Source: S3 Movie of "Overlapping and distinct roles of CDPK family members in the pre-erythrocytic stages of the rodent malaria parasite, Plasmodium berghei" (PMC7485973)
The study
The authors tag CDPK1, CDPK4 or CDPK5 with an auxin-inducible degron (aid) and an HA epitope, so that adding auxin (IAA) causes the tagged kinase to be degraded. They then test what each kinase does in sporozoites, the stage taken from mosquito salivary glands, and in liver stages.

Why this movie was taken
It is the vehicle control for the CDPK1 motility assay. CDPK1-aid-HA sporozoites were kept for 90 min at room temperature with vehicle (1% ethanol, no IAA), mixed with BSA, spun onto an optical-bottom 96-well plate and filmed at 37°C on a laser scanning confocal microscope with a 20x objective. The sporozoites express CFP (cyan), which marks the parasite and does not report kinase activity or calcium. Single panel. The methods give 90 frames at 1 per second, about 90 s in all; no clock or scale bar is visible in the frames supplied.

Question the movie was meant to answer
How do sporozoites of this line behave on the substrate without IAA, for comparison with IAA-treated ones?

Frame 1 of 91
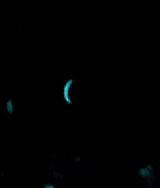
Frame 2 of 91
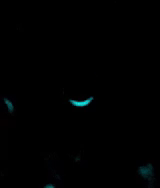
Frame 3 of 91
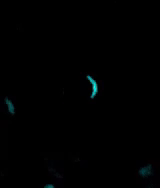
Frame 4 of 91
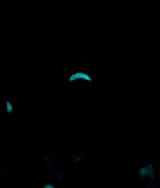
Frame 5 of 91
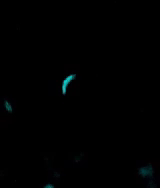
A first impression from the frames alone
The glide is several times too fast for the stated timing, and the one repeated picture accounts for the extra frame. Seen: the parasite advances about one body length along its arc per frame. Its crescent is sharp and has almost the same length whether it moves down one side of the circle or up the other (frames 1 and 13 versus 3 and 11). The file has 91 frames and the methods give 90; the doubled kymograph band at frames 64-65 is a repeated picture, which would explain the difference. Established: a sporozoite is about 10 µm long and glides on glass at about 1-3 µm/s. Inference: if all 90 acquired frames are present, the time base was probably not changed by resampling the finished file. That leaves a real interval of several seconds, frames dropped before export, or an unusually fast cell. If the scan is slow and runs along one image axis, a cell at about 10 µm/s should look stretched in one direction and shortened in the other. I see little of that, which favours a longer interval. This matters because any speed calculated at 1 s per frame, for this line or its IAA partner, would carry the same error.

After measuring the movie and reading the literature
The movie's stated one-second timing looks wrong
At the stated one picture per second the parasite in this movie would glide about ten micrometres every second, five to ten times the published speed, and because the one parasite followed in each of four sister movies keeps a similar pace, the true gap between pictures was probably several seconds.

The deciding test, reading time stamps and pixel size in the raw confocal file, could not be run. What follows is inference from speed.

A malaria sporozoite gliding on glass averages 1-2 micrometres per second, mostly counter-clockwise, so a body of 10-12 micrometres needs five seconds or more to advance by its own length. In S3 the parasite does this in a typical frame. It turns a median of 95 degrees and moves 1.1 body lengths, completing about 23 circuits in the file. The ratio needs no pixel size. At the stated 1 Hz it implies roughly 11-13 micrometres per second. The observation is confirmed.

The pace is not special to this cell. One cell followed in each of the CDPK4 and CDPK5 control movies (S5, S7) advances 1.0 body length per frame. In the two Ostir1 movies (S1, S2) one cell each turns about a third of a circle per frame, by a crude fit with scattered single steps. So 5 of 5 gliding movies opened agree, with five cells in all. The IAA-treated CDPK1 movie, S4, has no persistent glider and cannot be tested. A shared pace suggests the time base, not biology.

Debris beads give a weak and mixed second clock. If the body is about 11 micrometres long, four selected mobile beads need 1.1-2.3 s per frame by free diffusion, and more near glass. With a smaller pixel the range is 0.7-1.5 s and one bead fits 1 s or less.

The frame-count argument is only partly right. Frames 64 and 65 of S3 are copies, leaving 90 distinct frames. But all six opened files have 91 frames, and S1 and S5 have no copies. S2 and S4 replay frames 61-62 as 63-64, and one copy in S7 is followed by a double-length step as though a real frame had been lost. At least one file was disturbed in export, so thinning remains possible beside slow acquisition; no regular thinning was seen.

The shape argument decides little. Crescent length varies with direction by no more than about 4%. That excludes a slow scan filling the interval if the rows shown are the whole scan, but not a crop of a larger image, or a fast scan.

The paper's motility figures, Fig 5A and S4 Fig, plot only percentages judged by eye, and no sporozoite speed appeared in the passages read. No plotted motility result depends on the interval. This is probably a reporting or export error, of use only to someone extracting speeds from these movies.

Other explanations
1. Truly fast cells at 1 Hz (about 5%): needs sustained 10-13 um/s in all 5 cells followed, far above published averages; nothing in the files alone excludes it. 
2. Frames lost in export (about 33%, within the 88%). For: S7 21=22 is followed by a 193 deg step, as though a real frame was replaced, so at least one file was disturbed. 77=78 is followed by 238 deg, but the cell is cut by the image edge there, so that one is unreliable. S2 and S4 both repeat 61=63 and 62=64. Against: these are isolated faults; no regular thinning is seen, and S1 and S5 have none. 
3. Slow acquisition (about 55%, within the 88%): simple and consistent with a similar pace across movies; not shown. 
4. Aliasing, backward or more than one turn per frame (about 3%): the short steps argue against it, and more than one turn makes the speed worse. 
5. Pixel-scale error: cannot explain it, since the measure is in body lengths. 
The remainder (about 4%) is left for causes not considered.

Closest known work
Nearest: PMC3402405 (passages read): wild-type P. berghei in Matrigel at 2 frames per s, average 1.7 um/s, 75% circling counter-clockwise. Same path and direction; S3 at 1 Hz would be about 6-8 times faster. 
PMC5464670 (passages read): average 1-2 um/s, imaged at 0.33 Hz in the same kind of 96-well optical plate with BSA. 
PMC12884444 (passages read): 1-2 um/s on glass. 
PMC8557484 (passages read): one frame per 3 s, speeds above 1 um/s; patch-gliding peaks exceed circular gliding but are back-and-forth, unlike this cell. 
PMC12583564 (passages read): instantaneous speeds during circular gliding; no numerical maximum was found in the passages. 
What is left as new: no biology, only a likely mismatch between stated and actual frame spacing in these files, which none of these passages discusses.

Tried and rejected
Crescent length versus direction as a scan clock: no significant effect in S3, S5 or S7, and too weak to decide for a cropped or resonant scan; no known case of scan distortion was available as a positive control. 
The first reader's frame arithmetic (90 + 1 copy = 91): true for S3 only, 1 of 6 files. S1 and S5 have 91 distinct frames; S2 has 89, S7 86, and S4 90 by the strict cut or 89 counting its looser second pair. 
The inference that finished files were not re-timed: undermined by S7, though not shown wrong for S3. 
Signal loss of about 20% over the movie: uncalibrated, not usable as a clock. 
Bead diffusion: kept only as weak, mixed support. Choosing mobile beads biases the steps high; the 7 px linking limit biases them low. 
DIC ring fit: single steps unreliable; only the median is used.

